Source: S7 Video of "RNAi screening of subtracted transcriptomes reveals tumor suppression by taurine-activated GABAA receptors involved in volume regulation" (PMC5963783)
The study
The authors screen shRNA libraries in mouse embryonic fibroblasts (MEFs) for genes that affect growth without anchorage, and then examine GABA A receptors, taurine and cell volume regulation in these cells.

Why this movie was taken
It is one of a set of time-lapse movies of MEFs exposed to hyposmotic solution, taurine or other drugs, with or without inhibitors. Here attached DKO MEFs (lacking pRb and p107) are exposed to hyposmotic shock in the presence of L655703, described as a specific antagonist of the GABA A receptor subunit GABRA5 (100 nM). Cells sit on poly-D-lysine-coated glass and are loaded with calcein-AM, a green fluorescent dye of the cytosol. The chamber is continuously perfused; the hyposmotic solution has 40% lower osmolarity than the normal saline. Single panel, 66 frames. The methods give one image every 25 s; no clock or scale bar is visible in the frames supplied, and the moment the solution is switched is not stated.

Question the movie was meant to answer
How, if at all, do the shape of the cells and the distribution of the dye change during hyposmotic shock when this antagonist is present?

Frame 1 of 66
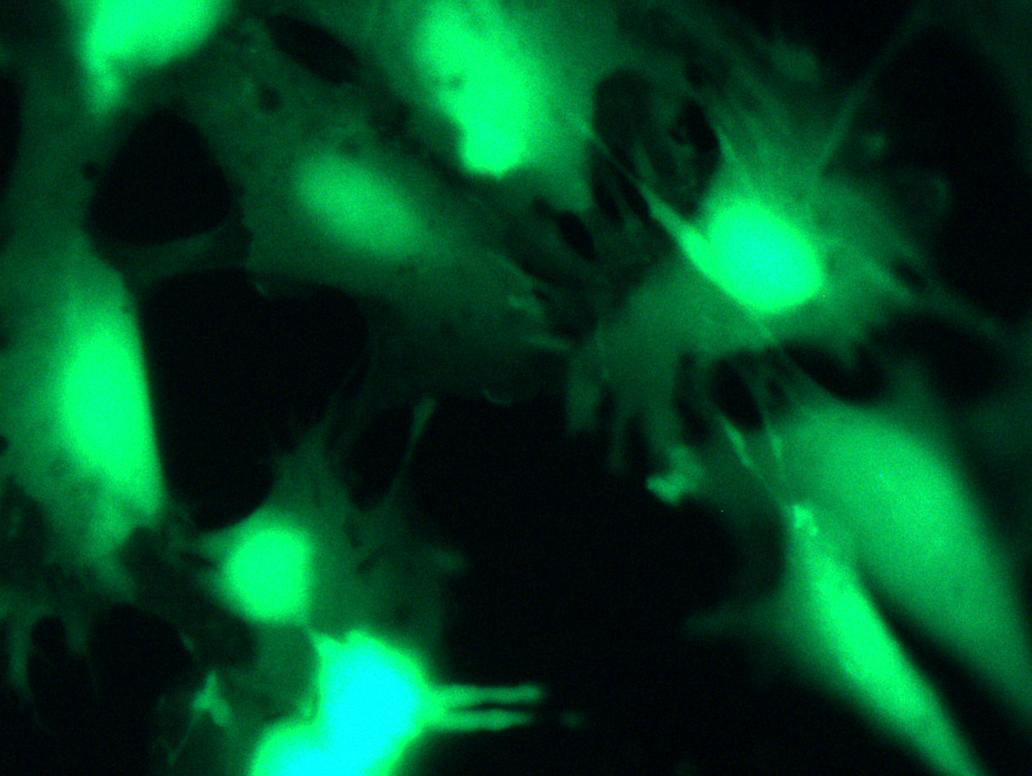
These fibroblasts are alive with intact membranes, because calcein-AM becomes fluorescent only after intracellular esterases cleave it, and the product stays inside only while the plasma membrane holds. Free calcein fills cytosol and usually the nucleus, so its brightness here mostly tracks cell thickness and dye load. The cells bulge brightly around the nucleus and thin into dim, broad lamellae with tapering processes and fine fibres that hold them to the glass and to neighbours, often overlapping them.

When outside osmolarity falls by 40%, water should enter within seconds to minutes, swelling the cells and diluting the dye. Many cells then recover volume by losing K+, Cl− and organic osmolytes such as taurine, with water following. Taurine can also open GABA A receptors, which are chloride channels, so the experiment asks whether blocking GABRA5 changes the response to swelling.

At this point the cells look like a resting, adherent population: well spread, with concave edges stretched between attachments and no obvious blebs. The compact, very bright cell at the lower edge is probably thicker or more heavily loaded; its signal is saturated, so it will report shape better than dye dilution. The time of the solution switch is unknown, so I treat this only provisionally as the baseline.

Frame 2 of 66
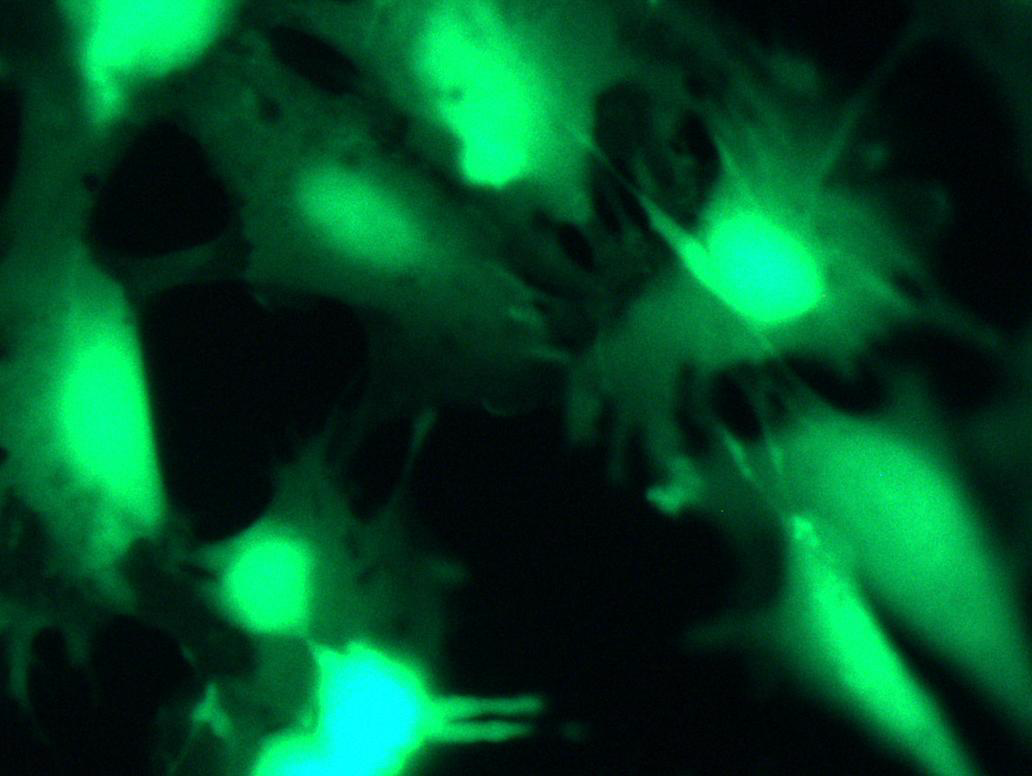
The fibroblasts hold their volume and attachments over this interval of about 25 s. All cells move the same way by about the same amount, so this is a shift of the field, not migration or retraction. Relative to one another, the perinuclear bulges, the concave lamellar edges and the paired processes of the brightest cell keep their outlines, and the gaps between cells neither close nor widen.

A cell taking up water would be expected to round up, fill in its concave margins or bleb, and none of that is visible. Calcein also stays inside the cells with no general dimming, so there is no sign of membrane leakage or marked dilution. The slightly brighter centre of the stellate cell is too small a change to separate from a focus shift.

Most likely the hyposmotic solution has not yet reached the cells, or its effect is still too small to see. This supports the provisional baseline, but says nothing yet about GABRA5 block.

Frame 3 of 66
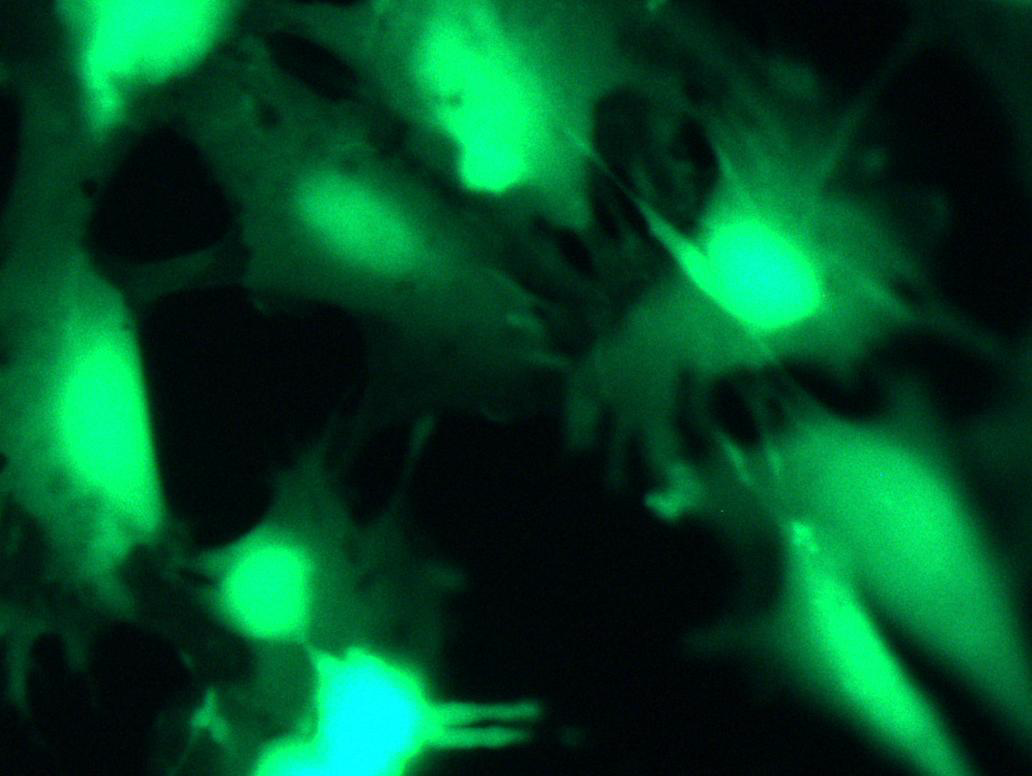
The fibroblasts still hold their resting shape and volume, with no sign of net water entry over this further interval of about 25 s. The small round-bodied cell keeps the same outline and the same fine contact with its brightly loaded neighbour. The thin lamella around it keeps its concave edge and narrow processes, where swelling would be expected to blunt or fill them. The whole field drifts together again, so the displacement is not cell movement.

Calcein remains inside the cells without general dimming, so their membranes are still intact and their cytosol is not measurably diluted. Widefield fluorescence could miss a slight rise in cell height, because a thicker cell with more dilute dye can look equally bright. Either the osmotic step has not reached these cells or swelling is still below what shape can reveal, so the effect of blocking GABRA5 remains untested.

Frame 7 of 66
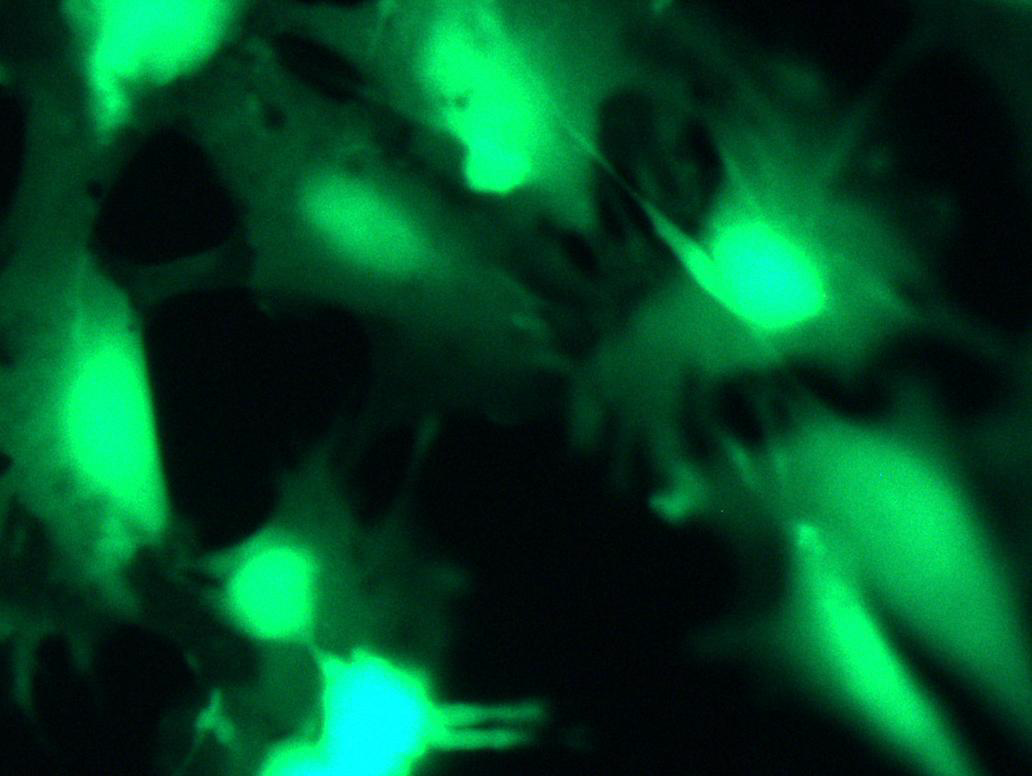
These fibroblasts stay spread and anchored over roughly 100 s, with no clear swelling response. The small round-bodied cell keeps its flat side, its concave lamella and its fine link to the brightest neighbour, and the gaps between cells keep their shapes once the shared drift is discounted. Calcein is still retained without general dimming.

Two hints are worth following. The lower knob of the upper bright cell looks rounder and more sharply necked, and the saturated core of the brightest cell looks somewhat broader. Early water entry could do this by raising the cell body, because the cortex resists least where it is weakly attached. However, the thin fibres and finger-like lamellar edges near the glass have blurred over the same interval, so a focus change could explain both.

If these cells are swelling, the knob should keep enlarging and the concave edges should fill. Until then, the effect of GABRA5 block cannot be judged.

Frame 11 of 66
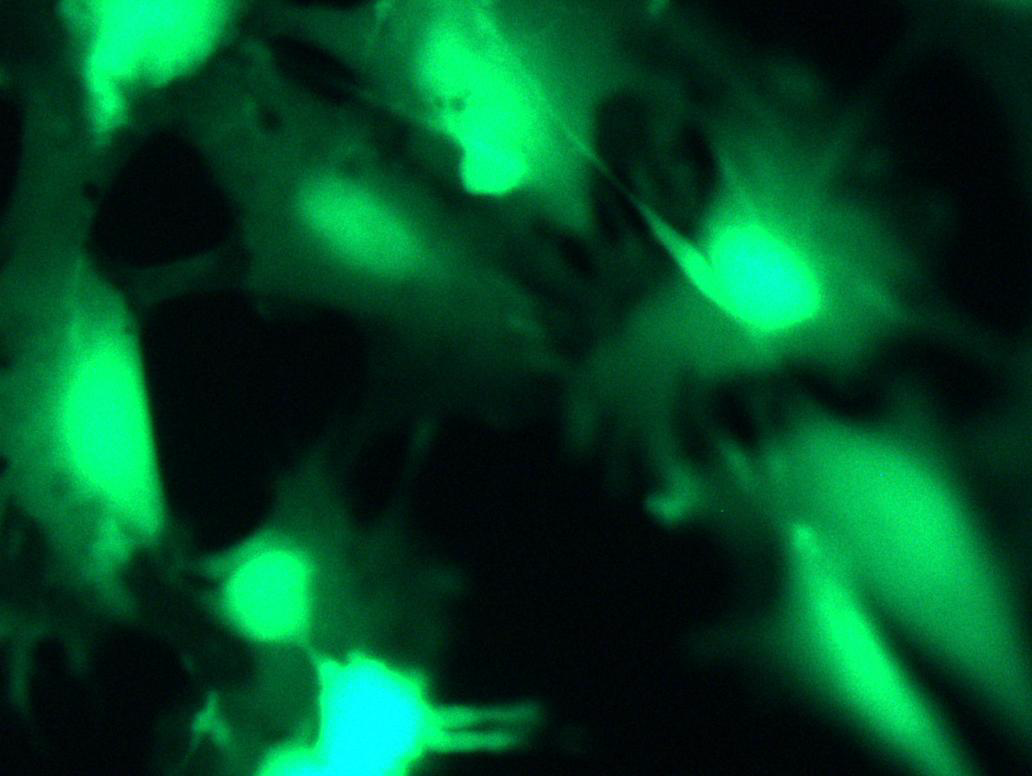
The fibroblasts remain at an apparently steady volume over roughly another 100 s, and the two hints of early swelling have not developed. The knob on the upper bright cell keeps about the same size and neck, and the brightest cell's saturated core does not clearly expand. The small round-bodied cell still has its flat side, its lamella still curves inward, and its fine link to the brightest neighbour persists, so water entry has not visibly overcome the tension between attachments. This weakens the swelling reading of the previous note and favours a focus change.

Calcein stays in the cell bodies and thin lamellae without progressive loss, so the membranes remain tight. Either the hyposmotic solution has not yet reached the cells, or they are gaining height or balancing water entry with solute loss in ways this view cannot resolve. Without a known switch time, this stability cannot be credited to GABRA5 block.

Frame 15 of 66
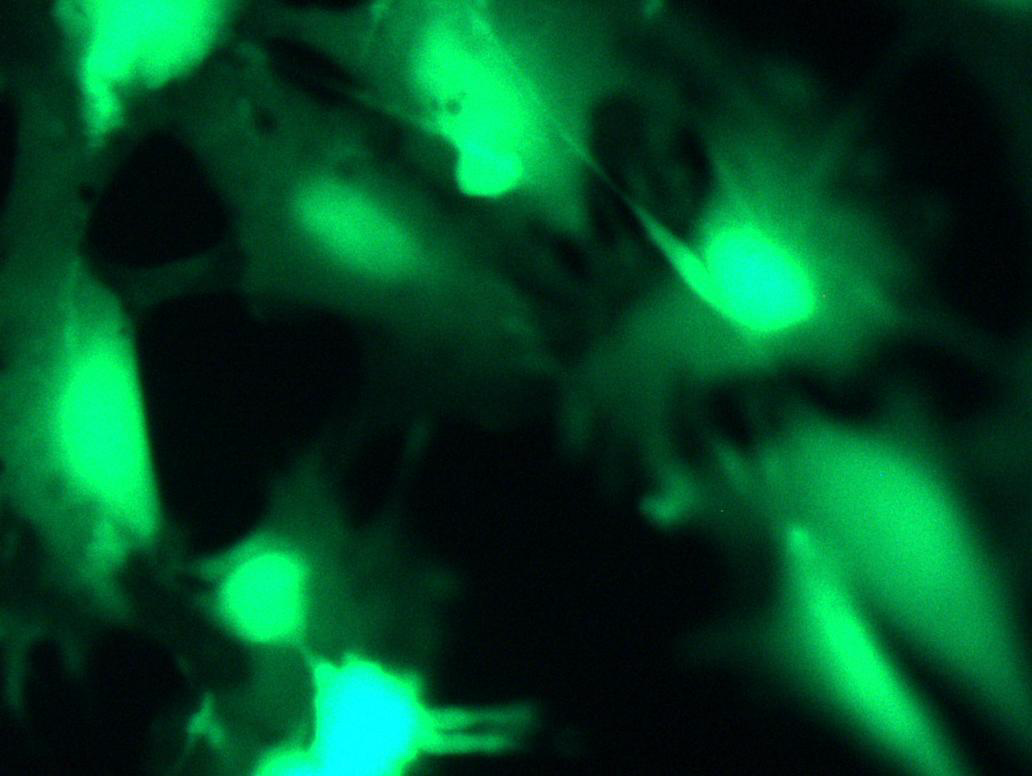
The fibroblasts again hold their shape and dye over roughly 100 s, bringing the total to nearly 6 min without a visible swelling response. The knob on the upper bright cell keeps its size and neck, and the small round-bodied cell keeps its flat side and its thin link to the brightest neighbour. The lamella around that cell still curves inward between its attachments, so cortical tension and adhesion still set its outline. The small common displacement is field drift.

The lamellar fingers and processes near the glass stay soft. The fibres beside the upper cell, including one that joins the knob's neck from the side, remain clear. The bodies do not change to match, which favours a focal plane that has risen above the glass, rather than water entry, as the cause of the earlier blurring.

Calcein retention shows that the membranes remain tight. Water can cross many cell membranes within a minute or so, so a full 40% osmotic drop acting throughout this period would probably have left some trace. I therefore lean toward a pre-switch baseline, although swelling in height or balanced volume regulation remains possible, and GABRA5 block is still untested.

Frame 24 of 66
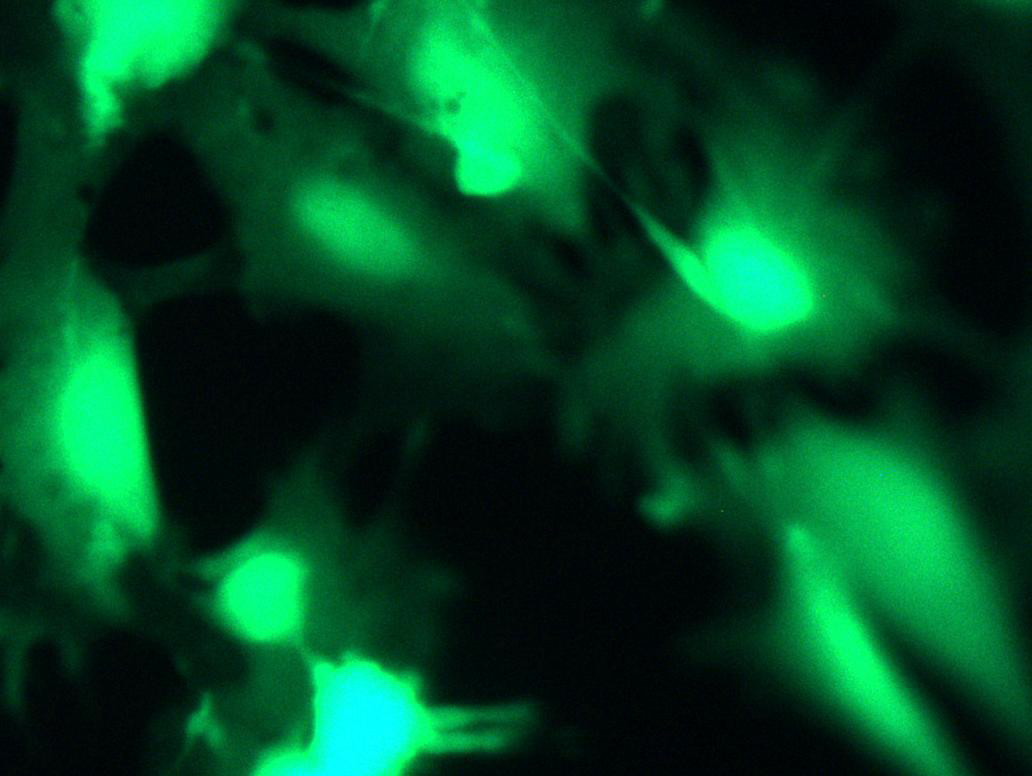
The fibroblasts remain in a steady state for nearly another 4 min, so almost 10 min have passed without visible net swelling. The small round-bodied cell keeps its flat side and its fine tether to the brightest neighbour, and the lamella around it still curves inward. Adhesion and cortical tension therefore still set these outlines, with no blebs or filled-in margins to suggest rising internal pressure.

The cells dim together by about 1 to 2%, in the stellate cell's bright core and in the small round-bodied, elongated and upper cells alike, and without any change of outline. A loss this slow, small and shared fits gradual bleaching better than osmotic dilution or leakage from one cell. The upper cell's knob is more sharply set off from the body but no larger, so it is not a growing bleb; part of that sharp neck is a thin fibre that reaches it from the side.

A pre-switch baseline still seems the simplest reading. If hyposmotic solution is already present, the cells are limiting swelling or hiding it in height, and this interval cannot show whether GABRA5 block contributes.

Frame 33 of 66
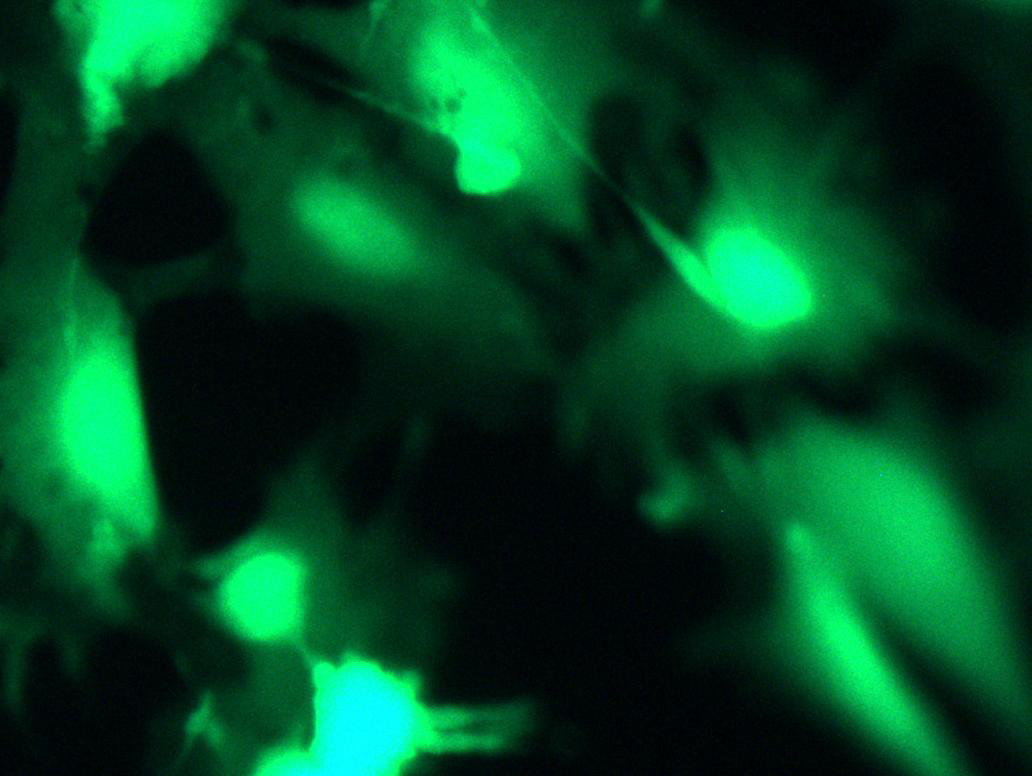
The fibroblasts keep their volume and attachments nearly constant for almost 4 min more, about 13 min in total. The small round-bodied cell still has its flat side and its tether to the brightest neighbour, and the two elongated cells stay separated by the same narrow cleft, which lateral swelling should have narrowed.

The upper bright cell's knob has a crisper rim, and the small dye-excluding spots beside it, probably vacuoles or other organelles, stand out better. Neither the knob nor the cell body has enlarged, and nearby fibres are also sharper, so focus explains this more simply than blebbing or vacuole growth.

Calcein signal falls by only about 1% until the last 25 s step, when all the cell bodies lose some 2 to 4% at once. Swelling or leakage would hardly strike every cell equally in one step with no change of outline, so this is more likely a change in illumination or detection, and calcein is still retained.

With half the movie gone, I hold the pre-switch reading more loosely: the cells may already be in hyposmotic solution and limiting their swelling, or swelling in height. Without the switch time or an untreated comparison, neither possibility shows what GABRA5 block does.

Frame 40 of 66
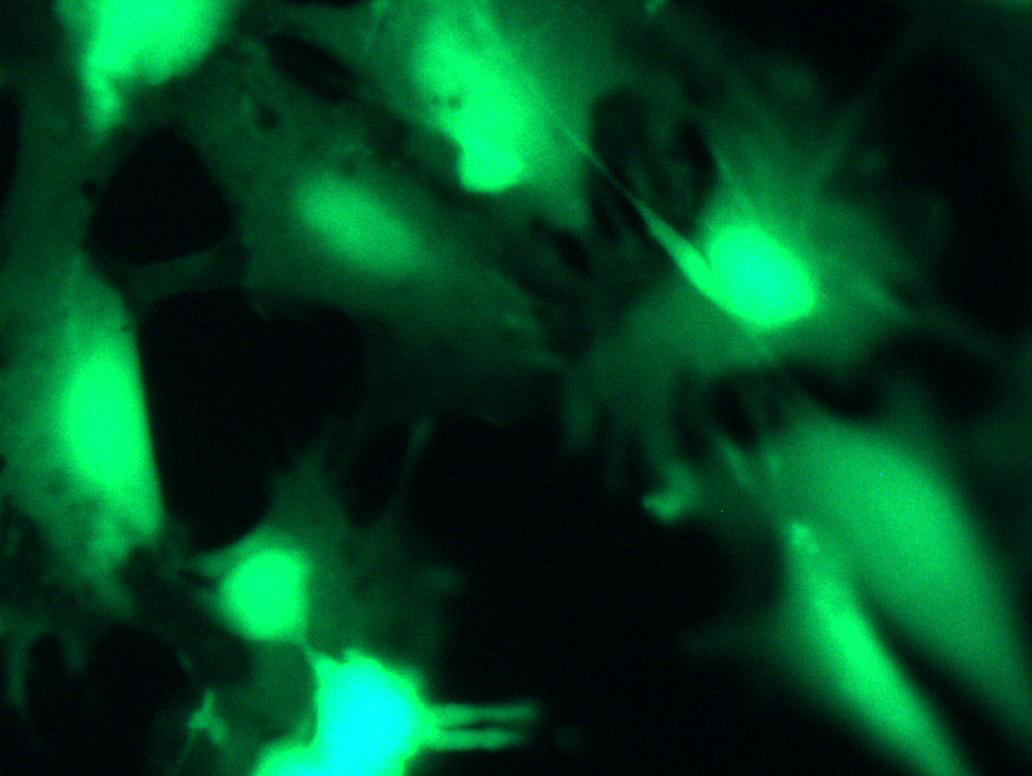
The fibroblasts still show no clear net swelling after roughly 3 more minutes, about 16 min in total. The finger-like lamellar edges, the brightest cell's paired processes and fine fibres around the stellate cell sharpen within one 25 s step and then stay sharp, while the upper cell's knob and its side fibre blur. This is a focus change toward the glass rather than new protrusions or a retracting bleb, and it suggests that the knob and that fibre sit higher than the lamellae.

The sharper basal view is useful: the small round-bodied cell's lamella still curves inward, its tether persists, and the cleft between the elongated cells stays open. Adhesion and cortical tension therefore still hold the spread footprint, and retained calcein argues against membrane rupture. Cell height remains unresolved, so upward swelling could be missed, and neither the osmotic switch nor an effect of GABRA5 block can be inferred.

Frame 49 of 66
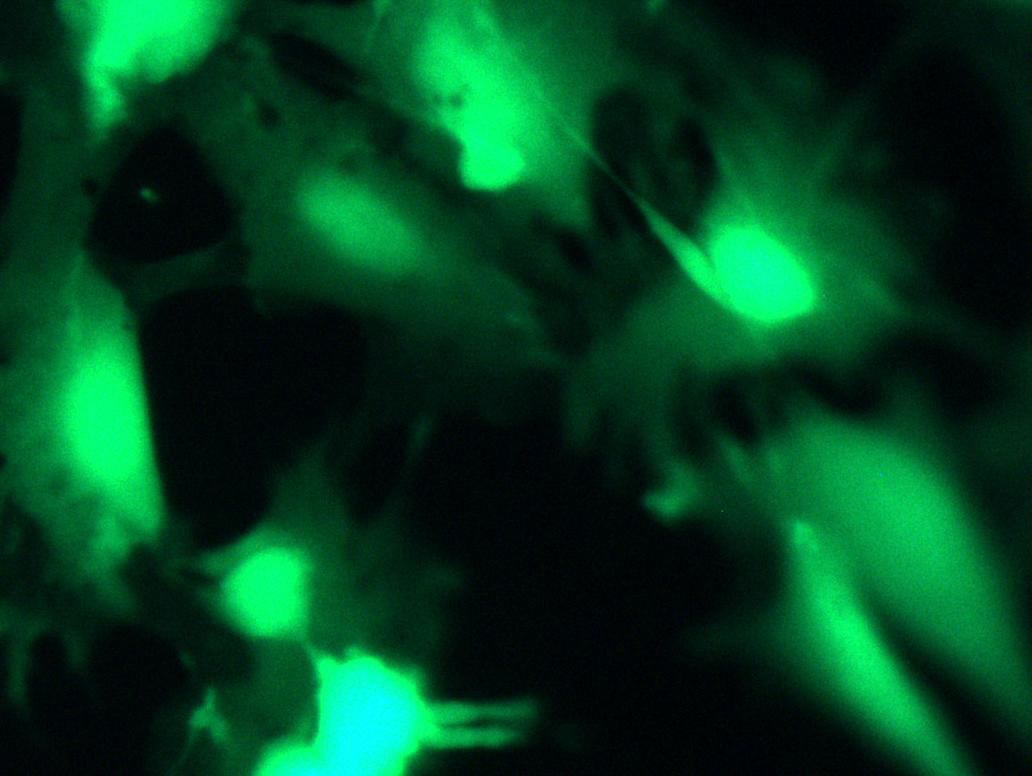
The fibroblasts still show no clear net swelling after nearly 4 more minutes, about 20 min in total. The small round-bodied cell keeps its flat side and tether, its lamella still curves inward, and the cleft between the elongated cells stays open, so adhesion and cortical tension continue to set the footprint.

The upper cell's knob regains its sharp rim and neck without enlarging, while the brightest cell's paired processes and the lamellar fingers blur. This reverses the earlier focus change, so it does not indicate a growing bleb or retracting processes.

The cells all dim together by about 5 to 6% within one 25 s step near the middle of this interval, then hold steady. Osmotic dilution could also dim many cells at once, but it should develop over several frames, differ between thick and thin cells and come with some change of outline. A sudden, nearly equal fraction in every cell body more likely reflects illumination or detection. The stellate cell shares this step rather than losing dye on its own.

The cells are either not yet challenged, limiting their swelling, or swelling in height, so the role of GABRA5 remains unresolved.

